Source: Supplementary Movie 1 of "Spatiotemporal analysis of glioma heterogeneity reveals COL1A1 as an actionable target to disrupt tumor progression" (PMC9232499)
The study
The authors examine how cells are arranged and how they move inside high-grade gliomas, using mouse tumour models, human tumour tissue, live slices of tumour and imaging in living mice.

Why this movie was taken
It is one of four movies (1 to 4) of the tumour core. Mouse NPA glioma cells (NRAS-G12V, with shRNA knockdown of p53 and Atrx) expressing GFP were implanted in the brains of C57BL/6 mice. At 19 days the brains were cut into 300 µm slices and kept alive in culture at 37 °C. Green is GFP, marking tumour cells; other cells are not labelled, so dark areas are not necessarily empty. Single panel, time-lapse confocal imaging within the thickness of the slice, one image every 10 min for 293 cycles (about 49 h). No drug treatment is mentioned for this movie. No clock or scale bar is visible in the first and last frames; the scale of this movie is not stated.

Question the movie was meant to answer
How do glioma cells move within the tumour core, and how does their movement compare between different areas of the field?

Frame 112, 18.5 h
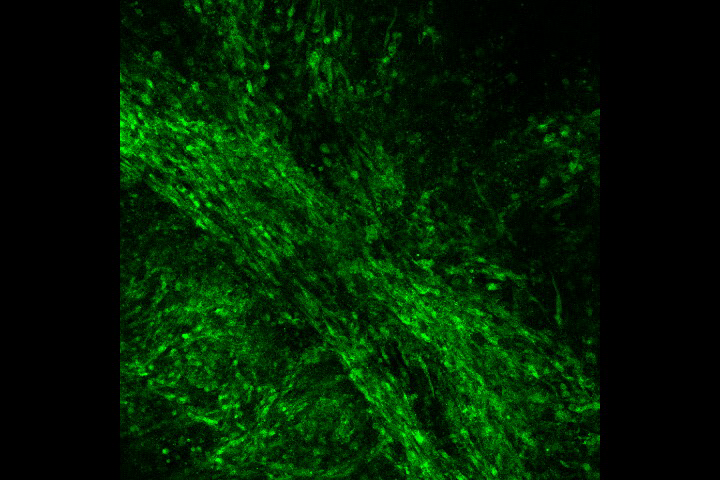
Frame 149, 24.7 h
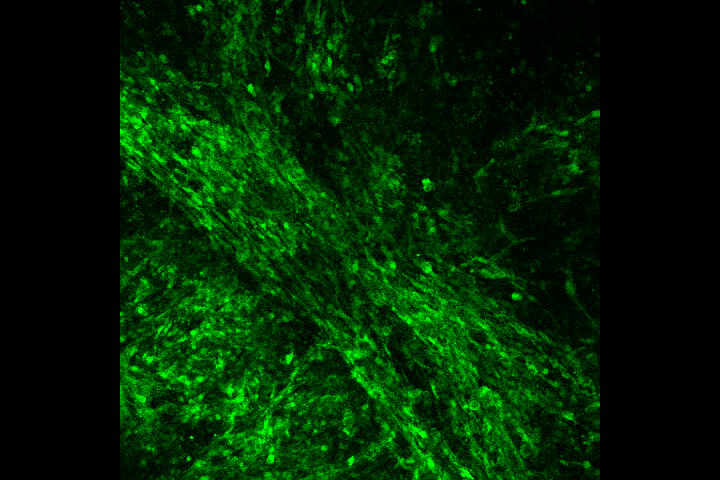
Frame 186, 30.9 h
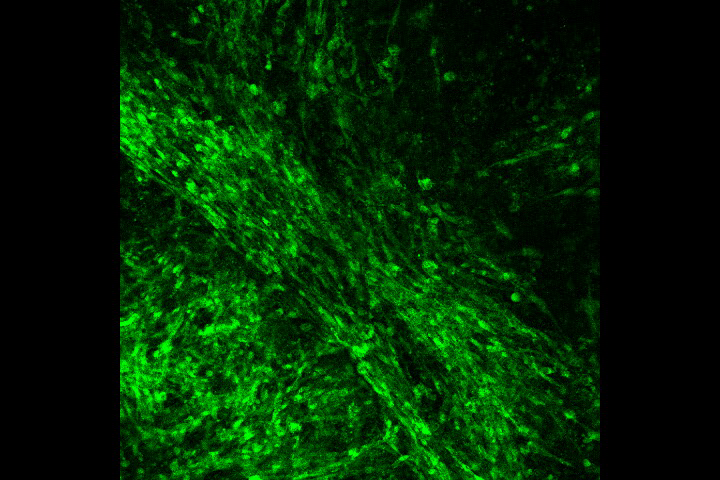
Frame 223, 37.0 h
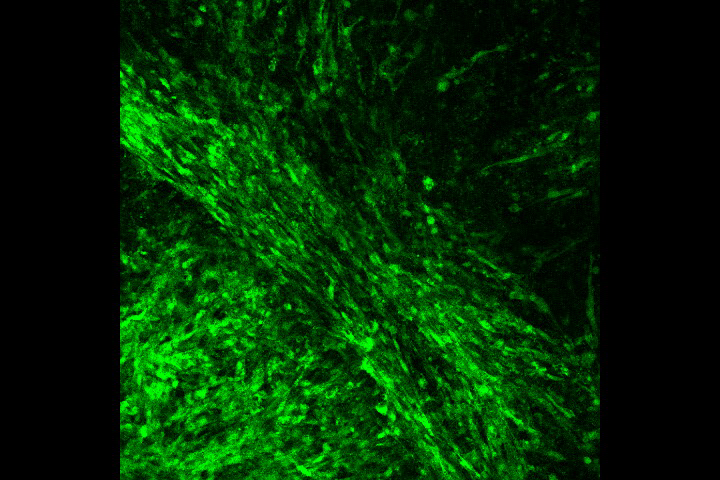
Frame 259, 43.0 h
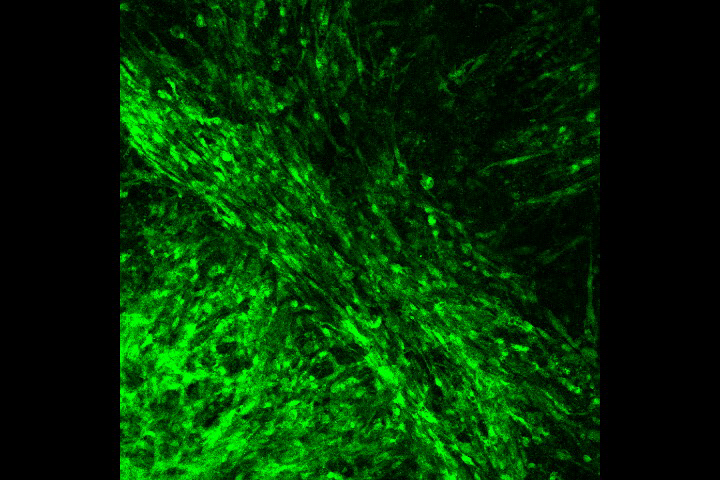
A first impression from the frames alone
A crowd pushes sideways on an aligned band without turning its cells. From about 18 h the crowded region and the strand shift across the band's axis and the gap narrows, while tissue across the band hardly moves. Despite this sideways squeeze the band keeps its axis and most of its cells keep their places. Squeezing spindle cells from the side should favour alignment at right angles to the push, so the crowd could be reinforcing the band rather than disrupting it. This would be a mechanical link between two migration patterns. Slow tilting or settling of the slice could also give graded displacement.

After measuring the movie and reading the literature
Tumour slice compacts sideways across its aligned band
In one film of a living mouse brain tumour slice, a crowded region drifts sideways towards a band of aligned cells and the band narrows without turning, but all four tumour-core films shrink in the image plane, and the gain in alignment does not follow the squeeze, so the film does not show that the crowd strengthens the band.

The tests that would prove the proposed link (cutting the strand, beads, depth imaging, blocking motility) cannot be run on this film, and those that could be run do not support it.

What is seen, in one movie: the crowded lower-left region drifts sideways towards the aligned band. Tracers following the texture from 6 to 46 h moved 45-50 px in the crowd (about 80 µm), 31-38 in the flanking strand, 23-30 on the near side of the band and 6-8 in its core and far side. The strand moves as an intact line. The near side shortens across its axis by 0.6-0.7% per hour with little change in length. The crowd speeds up hours before the band, though sliding begins before 18 h. The gap does not narrow steadily: its own width changes little until the end.

The band keeps its axis at 45-49 degrees. Followed with the tissue, order rises in 13 of 16 near tiles and 17 of 20 far tiles. On the near side the rise is within error of passive squeezing. But the far side, squeezed less, gains at least as much, and the strand loses order (3 of 4 points). Local strain does not predict local orientation change in any of four core movies. The order measurement does detect an imposed squeeze of 8-25%, but the tile-by-tile test has low power. My first impression that the crowd's cells turn across the band mostly vanishes when the tissue is followed.

Compaction is general: 4 of 4 core movies shrink in the plane by 0.2-0.5% per hour. In border Movie 5, the red host-tissue signal moves and shortens with the tumour. Published work shows that cultured brain slices contract and thin. Simple tilt is unlikely as the only cause, since the motion starts in sequence and dies out beyond the band.

The source already calls the crowd a flock heading at about 45 degrees and the band a stream, and Fig. S16A shows up-right vectors inside the near edge of the stream. I found no strain or displacement analysis in Fig. 7, Figs S16-S20 or the passages read. Alignment under confinement and displacement by a denser tissue are known elsewhere.

Conclusion: sideways displacement and compression are real in this slice; the cause is untested; reinforcement is not supported. A push by the crowd remains possible but cannot be told from slice compaction.

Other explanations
1. Crowd pushes and thereby reinforces the band (first reader). For: compression across the axis, crowd speeds up first, band order rises in 30 of 36 tiles. Against: the rise is not placed where strain is, strand order falls, 0 of 4 movies show the link. Push of any kind 0.4 (overlaps the best explanation); reinforcement 0.15.
2. Compaction of the explant alone, no crowd push. For: 4 of 4 core movies; red host tissue in Movie 5 also moves and shortens; brain slices are known to contract and thin. Against: crowd speeds up before strand and band, and motion dies out beyond the band. 0.35. Red/green crosstalk in Movie 5 was not excluded.
3. Rigid tilt, settling or focus drift alone. For: one plane, brightness nearly doubles, drift before 6 h. Against: near side loses about 15% of its width in 23 h, with a sequential start and near-zero motion beyond the band. 0.1 as sole cause; sinking or thinning may contribute.
4. Band or gap pulls the crowd in. Against: speed is highest in the crowd and falls towards the band. 0.15.
5. Only single cells migrate. Against: strand lines move sideways intact while their cells lie along the strand. 0.1.
(Probabilities overlap; several causes can act together.)

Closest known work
Nearest: PMC9232499 (source, opened): same movie, flock heading for the stream, vectors extending into it. Left as new: the measured gradient of displacement, about 0.6-0.7 %/h sideways shortening of the near band with a fixed axis, in one movie.
PMC13177379 (opened by keyword): hippocampal slices thin and contract through cell forces. Same: compaction of cultured brain slice. Differs: no tumour or aligned band.
PMC11234378 (opened by keyword): spindle-shaped fly amnioserosa cells align under confinement by neighbours, with laser cuts and genetics. Same mechanism as proposed; differs in tissue, and it was tested there.
PMC9276766 (opened by keyword): denser monolayers displace less dense ones, pressure-gradient flow. Differs: 2D epithelia.
PMC7244185 (opened by keyword): glioma model in which density and steric avoidance favour streams. Differs: no outside squeeze.
PMC11095212 (opened by keyword): oncostream formation in vitro depends on density; no compression in the passages read.
PMC10618488 (abstract opening only): fibroblast capsule compresses cancer cells.

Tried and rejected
Half-depth gap width: not monotonic. Ridge tracker jumps on the outer band ridge and has a glitch near 6 h on the strand; only strand and far-ridge end positions used. Fixed-position orientation as evidence that crowd cells turn: shrinks from -0.125 to -0.022 when followed with the tissue, so my earlier reading of active turning was withdrawn. Fixed single points for strand order replaced by moving points, still falling but n = 4. Whole-image registration as drift: mixes flow and drift. Brightening as cause of higher order: rejected. Strain as predictor of orientation change: nothing in 4 of 4 core movies; low power because expected changes are 0.03-0.08.

